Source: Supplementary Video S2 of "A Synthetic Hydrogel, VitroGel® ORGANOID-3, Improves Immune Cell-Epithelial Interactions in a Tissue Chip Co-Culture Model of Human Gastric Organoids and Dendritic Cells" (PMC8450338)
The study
The authors adapt a flow chip with a glass-bottomed well to culture human gastric organoids together with human dendritic cells, and compare gel materials that surround the organoids.

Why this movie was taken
It shows the co-culture with organoids in the synthetic polysaccharide hydrogel VitroGel ORGANOID-3; a companion movie uses Matrigel. Red: organoids grown from human stomach tissue, expressing mCherry. Green: dendritic cells derived from human blood monocytes, labelled with CellTracker Green and delivered onto the gel by syringe pump, then kept under slow medium flow. Yellow is where red and green overlap in this view. Single panel: a 3-D rendering of a live confocal stack (10x, 11 µm Z-step) in a gridded box. The caption mentions coloured lines for cell tracks; none are evident in the first and last frames. One frame every 10 min; printed clock 0:00:00 to 20:50:02 (h:min:s). Scale bar 200 µm.

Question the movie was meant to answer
Do the dendritic cells move within this hydrogel over about 20 h, and where are they relative to the organoids?

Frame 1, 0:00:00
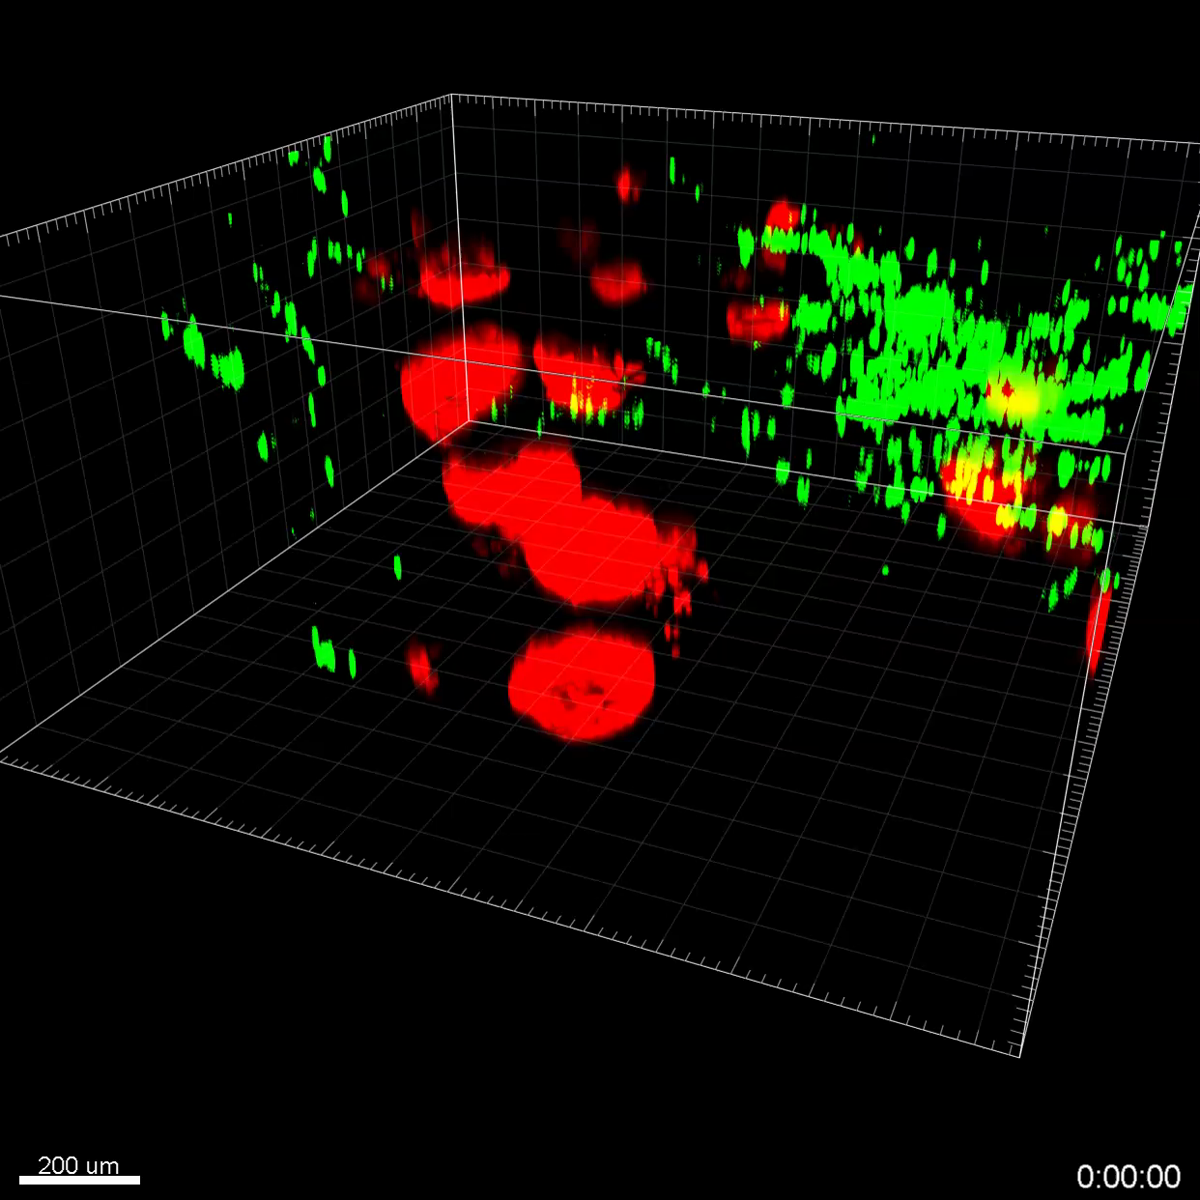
The system rebuilds one encounter from the stomach wall, between epithelium and the immune cells that patrol beneath it. Gastric organoids are epithelial bodies that usually enclose a lumen, with the basal surface facing the gel. In tissue, dendritic cells lie below that basal surface, sampling antigen and responding to epithelial chemokines. In other work, human monocyte-derived dendritic cells crawl in an amoeboid way through porous collagen, with little need for adhesion, but in dense matrices such as Matrigel they switch to a slower-to-build, protease-dependent mode (PMC5936769). The experiment asks whether this polysaccharide hydrogel lets them move, since its mesh and available ligands could permit or block either mode.

At the start, the mCherry organoids range from small clusters to bodies roughly 200 µm or more across, some touching; dark gaps in one may be part of its lumen. Small cell clumps beside a large organoid could be buds or shed cells. CellTracker-labelled dendritic cells are very unevenly distributed: a dense crowd surrounds a few organoids at one side, while the largest organoids have few or none nearby. This probably reflects where delivery left them rather than attraction. Overlapping signals suggest proximity, but in this projection they do not prove contact or entry. The cells' shared vertical stretch is probably coarse Z-sampling, not polarity. One frame cannot show motility.

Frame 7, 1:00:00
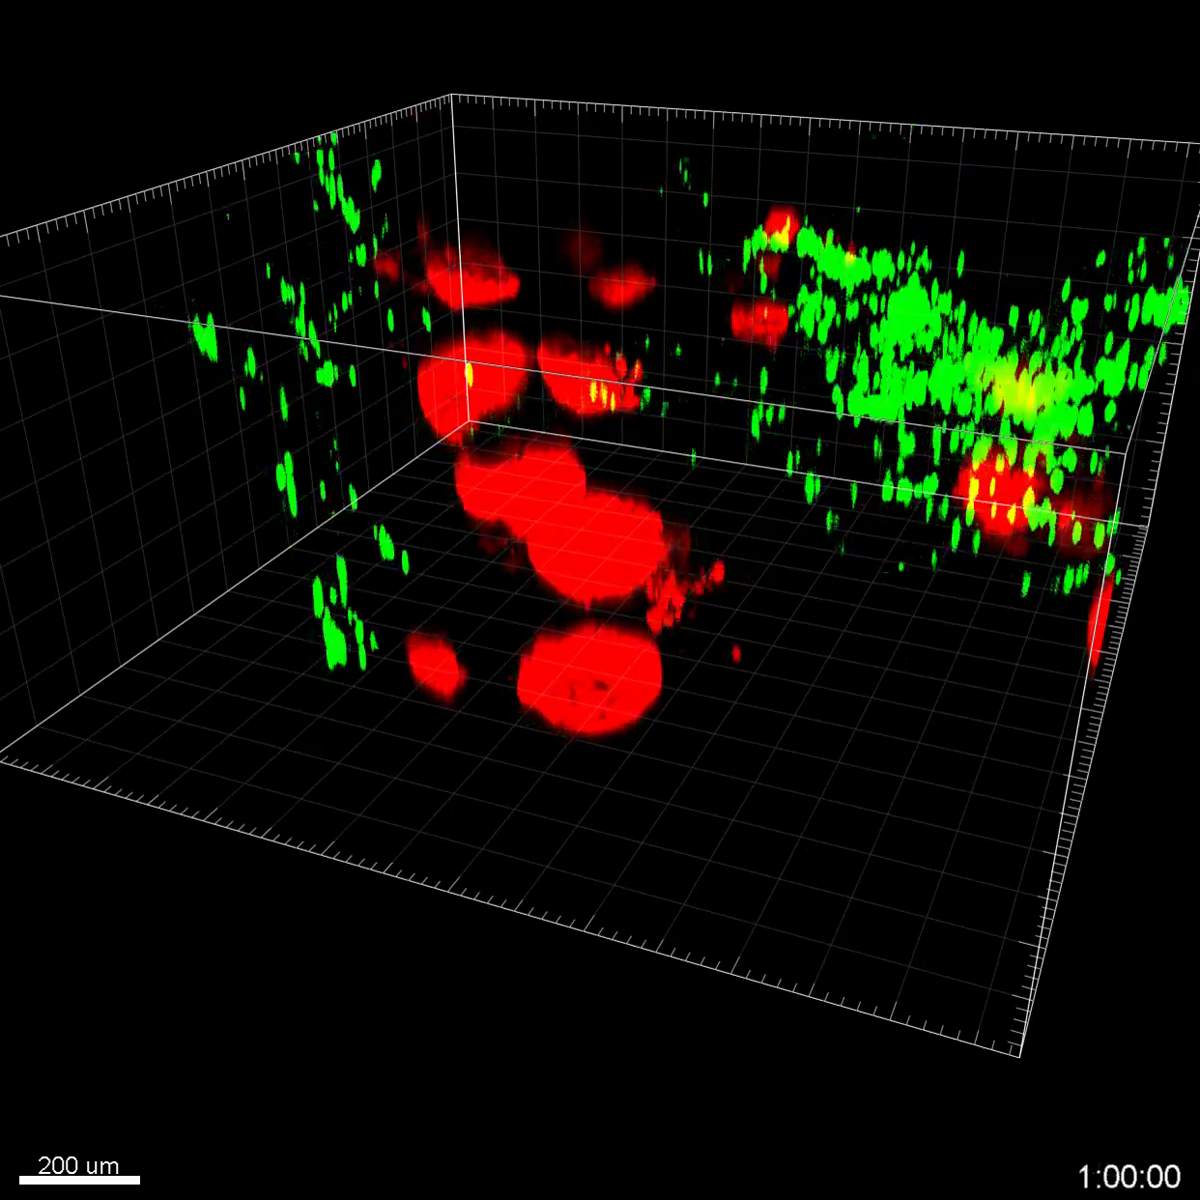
Within an hour, dendritic cells have changed position relative to the organoids in the sparsely populated side of the gel, but it is not yet clear that they crawl. More CellTracker-labelled cells sit there now. Several appeared together at about 0:20, then mostly kept their places, which fits flow-borne or settling cells better than steady migration. One labelled cell appears over the margin of a large organoid at 0:30 and lies well inside its outline by 0:50. If it is the same cell, it covered roughly 50 µm in projection, a plausible amoeboid speed, though depth and true contact are unresolved.

The organoids shift together by some 20 µm, while one small body enlarges and another disappears, too fast for growth or death. The gel is probably drifting through the imaged volume, which could also bring cells into view. The dense crowd stays around its organoids, with no visible dispersal. The mCherry clumps beside the large organoid rearrange, making shed cells likelier than buds.

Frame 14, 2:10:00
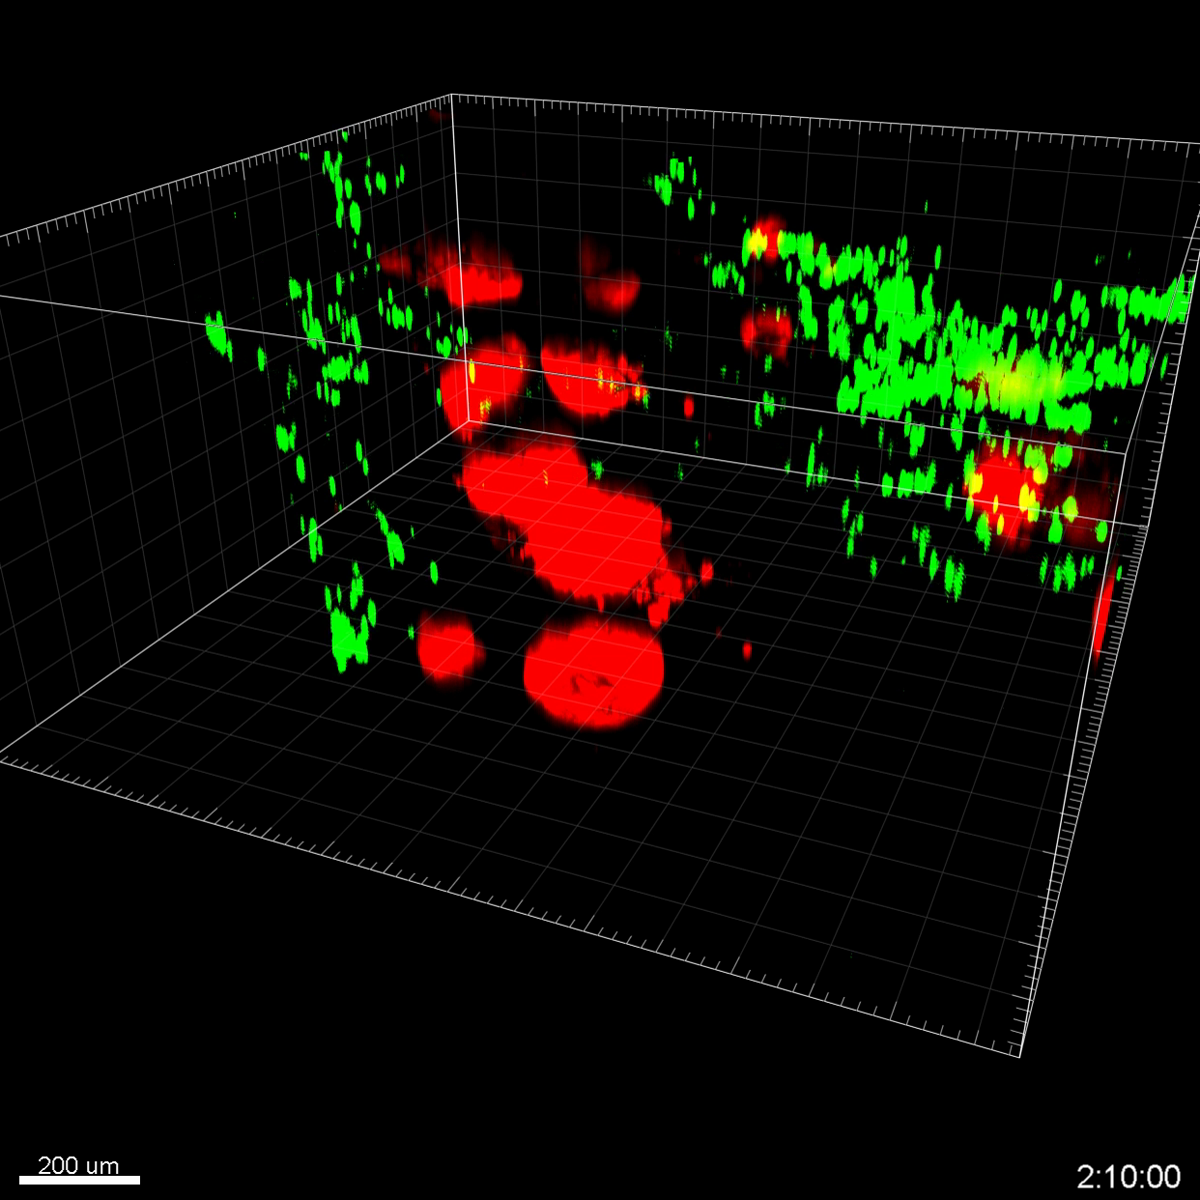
The gel still seems to be shifting locally, and dendritic cells are redistributing within it. Along the sparsely populated side, labelled cells and a neighbouring small organoid shift the same way by roughly 20-30 µm, so much of that displacement is probably passive. The large organoids move less, which suggests deformation or uneven flow-driven drift rather than simple stage movement. One cell near that organoid advances about 45 µm, mostly between 1:20 and 1:40, exceeding its neighbours. It is a candidate crawler, though flow could also carry it.

More labelled cells overlap the margin of a large organoid by 1:40, but that organoid's outline recedes over the same period, so drift in depth could explain both. At 1:50 a cell-sized mCherry body appears beside the frayed edge of another organoid and moves some 30 µm away by 2:10; it is probably a shed epithelial cell or fragment. The crowd remains anchored around its organoids without clear dispersal.

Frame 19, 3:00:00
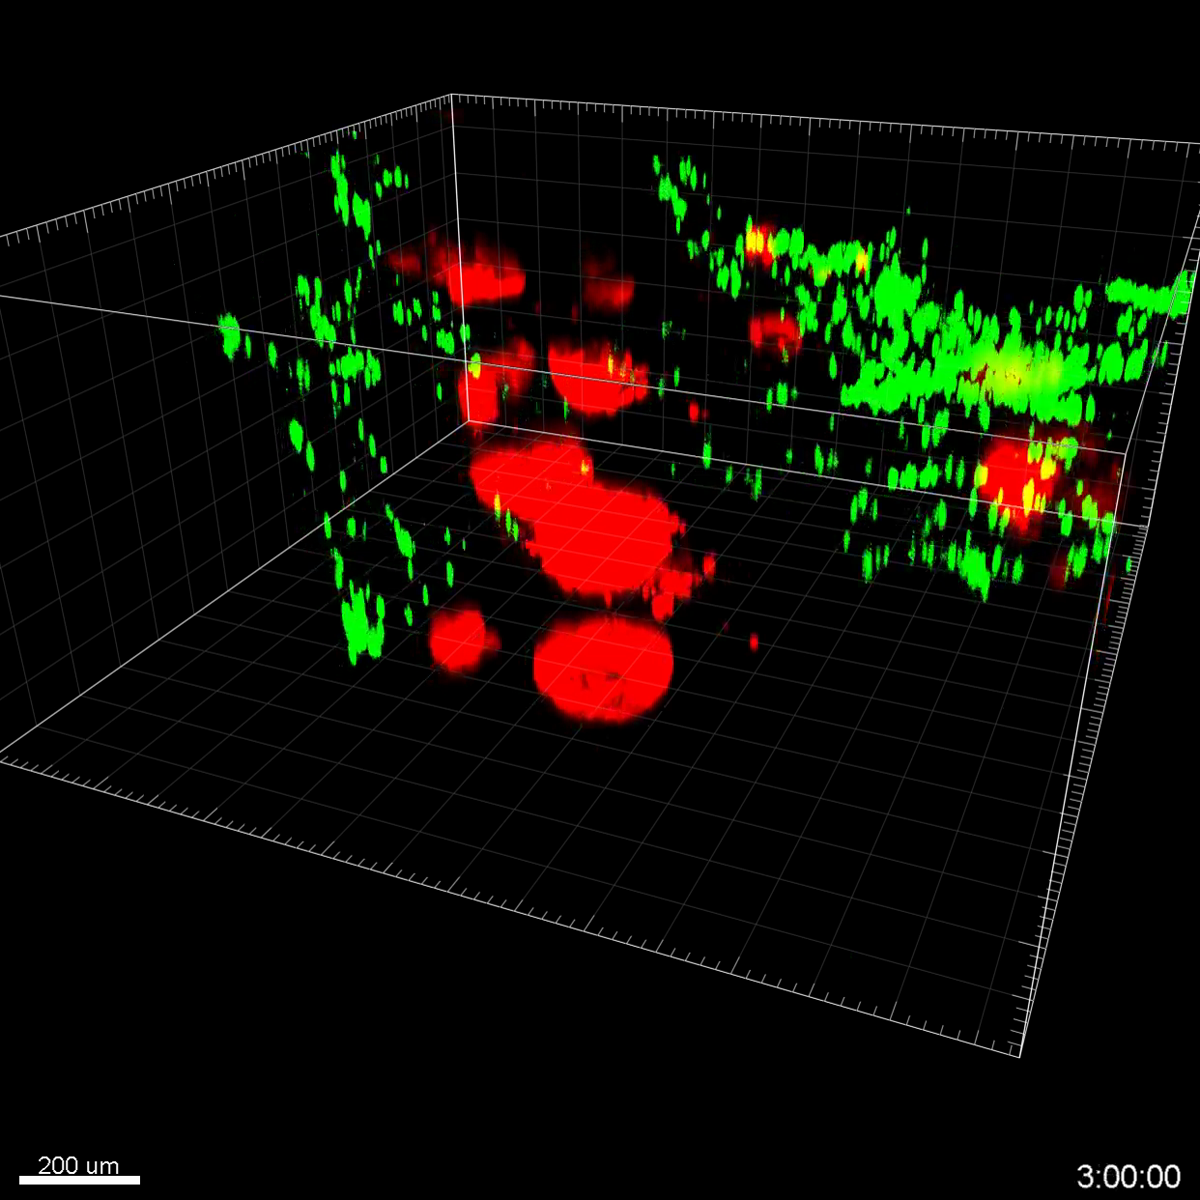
The gel with its organoids and dendritic cells shifts largely as one body here, mostly in a single step of 10-20 µm between 2:30 and 2:40. The large organoids share this displacement, so slippage of the whole gel or the chip now looks likelier than local deformation for this step. Part of one organoid fades and another at the edge of the volume nearly disappears, changes that fit movement through the imaged space better than tissue loss.

Against that shared motion, a labelled cell over the large fused organoid is the best crawling candidate. It holds its place until 2:30, then advances to the organoid's margin; if it is one cell, it gains roughly 65 µm on the organoid by 3:00, about 2 µm/min. Other labelled cells line up along the organoid's opposite flank from 2:40, which could be arrival at the epithelium or entry into the imaged depth. More dendritic cells also appear between the crowd and the large organoids, perhaps dispersing, though drift in depth could reveal them too.

Within the crowd, a small mCherry body appears at 2:30 and overlaps CellTracker from 2:40. Capture of epithelial debris is possible, but projection cannot show uptake.

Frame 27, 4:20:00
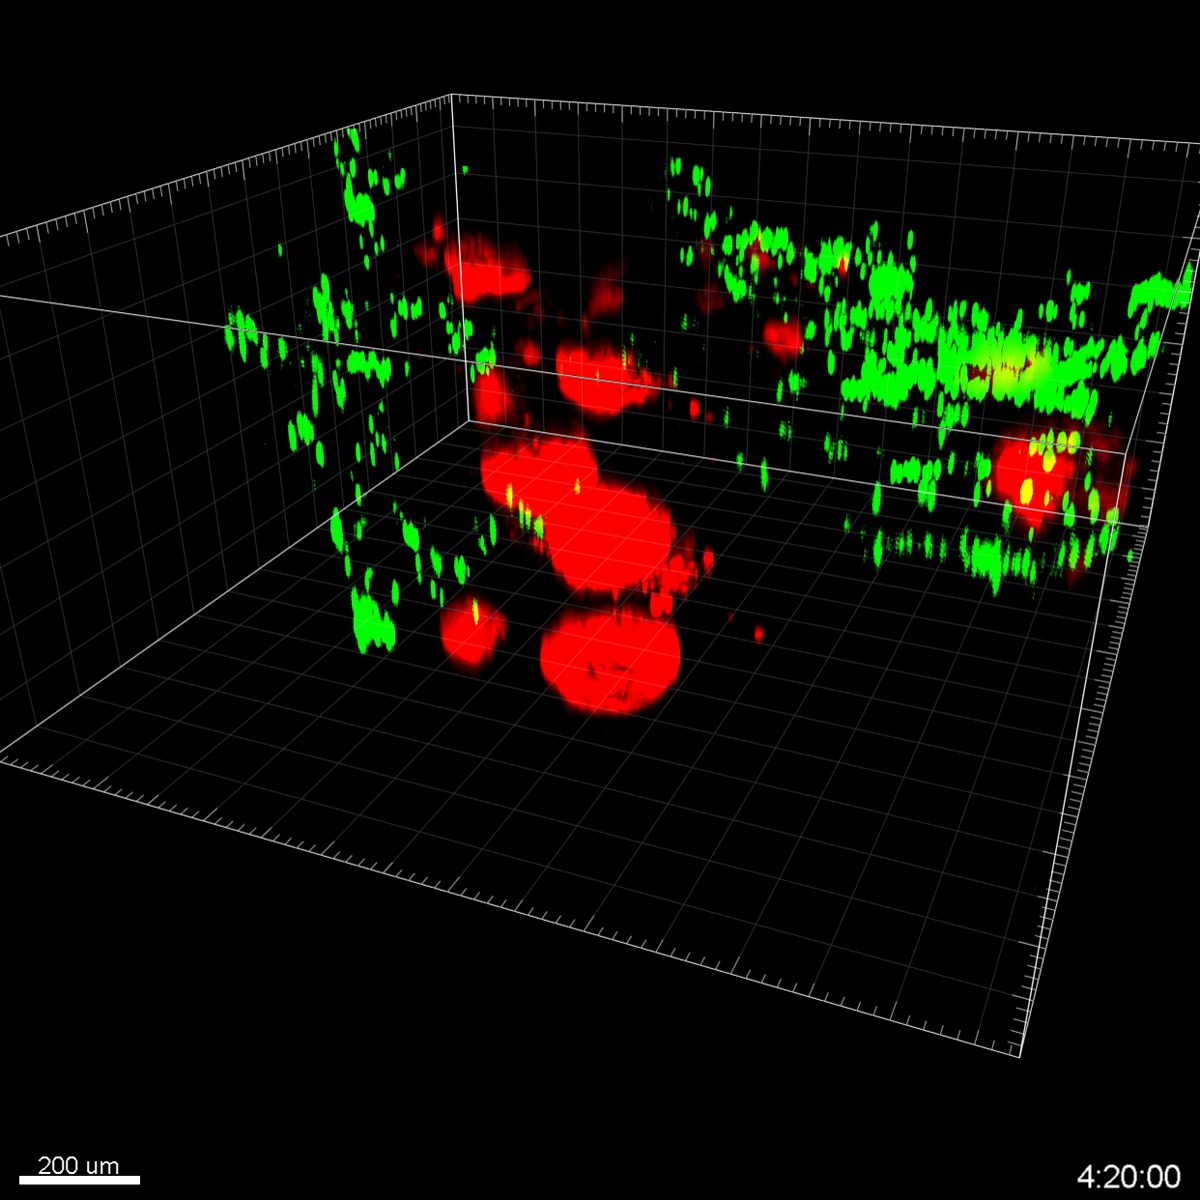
A labelled cell on the fused organoid now seems to patrol its surface rather than cross it once. Its small signal can be picked out at every 10-min step: it stays near the margin until 3:40, then lies about 70 µm farther inward by 4:10, while the organoid shifts only a few micrometres. If this is one cell, out-and-back crawling explains it better than drift.

Other dendritic cells separate from their neighbours. In the sparse side, a compact CellTracker-labelled clump loosens into several cells spread over some 50-80 µm, visibly by 3:40. Uniform drift would not pull neighbours apart, so crawling is probable, although cells rising from other depths could mimic it. Another clump nearby stays together, so any motility is uneven. A row of labelled cells along the fused organoid's flank gains members and stays there, consistent with contact. From 4:10 a labelled cell overlaps the small neighbouring organoid; arrival is possible, entry unproven.

Drift is uneven: the small organoid and those in the crowd shift by about 20-25 µm, the fused one barely. The dense crowd starts to loosen, and its labelled area is now about a fifth below the start, while the sparse side has gained signal. Spreading, departure or changing depth could all contribute; dye loss alone would not raise one side and lower the other. Some organoids there and beyond fade or change outline, probably as they drift in depth.

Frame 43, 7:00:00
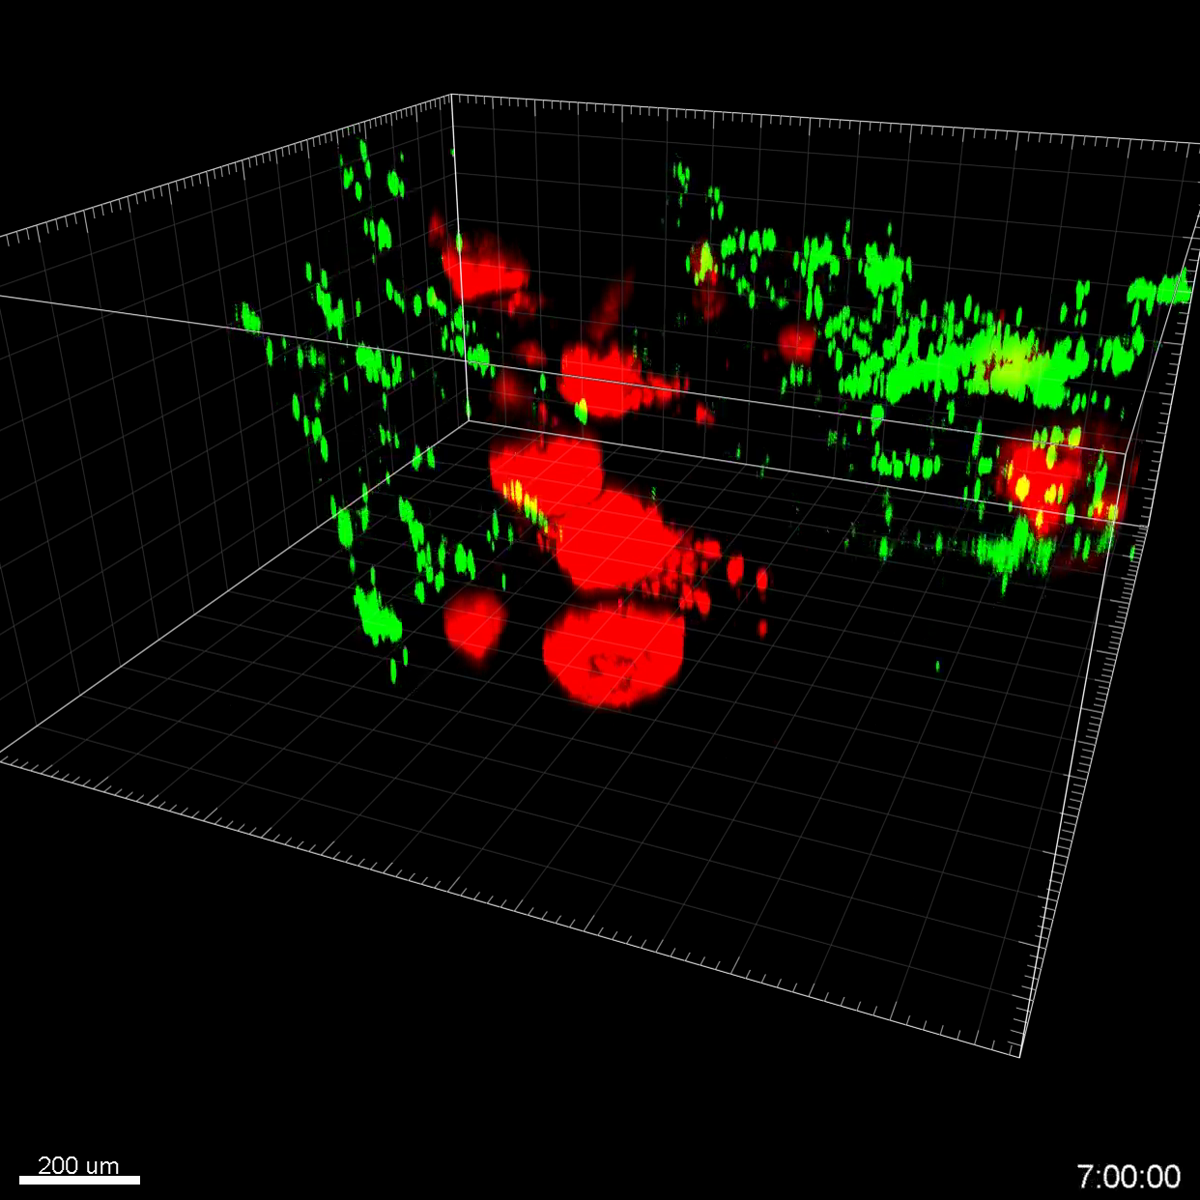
Dendritic cells travel to an organoid and gather on it, the most continuous evidence of crawling so far. At about 5:10 a few CellTracker-labelled cells lie in the gap beside the organoid with the frayed edge; they reach its margin by 5:50, slide along it, and form a bright clump on its underside by 6:40 that holds to 7:00. They cover roughly 130 µm at about 1.4 µm/min while the organoid shifts only a few micrometres, so gel drift cannot carry them. The projection still cannot prove contact.

Beside the fused organoid, a cluster of mCherry bodies comes apart, probably shed epithelial cells or fragments losing their hold on one another. The cluster stays compact through 5:40, breaks up at 5:50, and by 6:10 its pieces reach up to roughly 90 µm farther out, with little further movement. An isolated mCherry body nearby barely moves, so whole-gel drift cannot explain this. A local slip or rupture of the gel, or release of loosely held cells, fits the abruptness better than epithelial crawling, though death is not shown.

The dendritic crowd's labelled area falls by about another fifth while the sparse side's hardly changes, so cells there have probably spread, left or changed depth rather than only lost dye. CellTracker signal joins a small distant organoid by 5:10 and persists. The labelled cell over the small organoid at 4:20 has left its outline by 5:10, so stable entry there now looks unlikely.

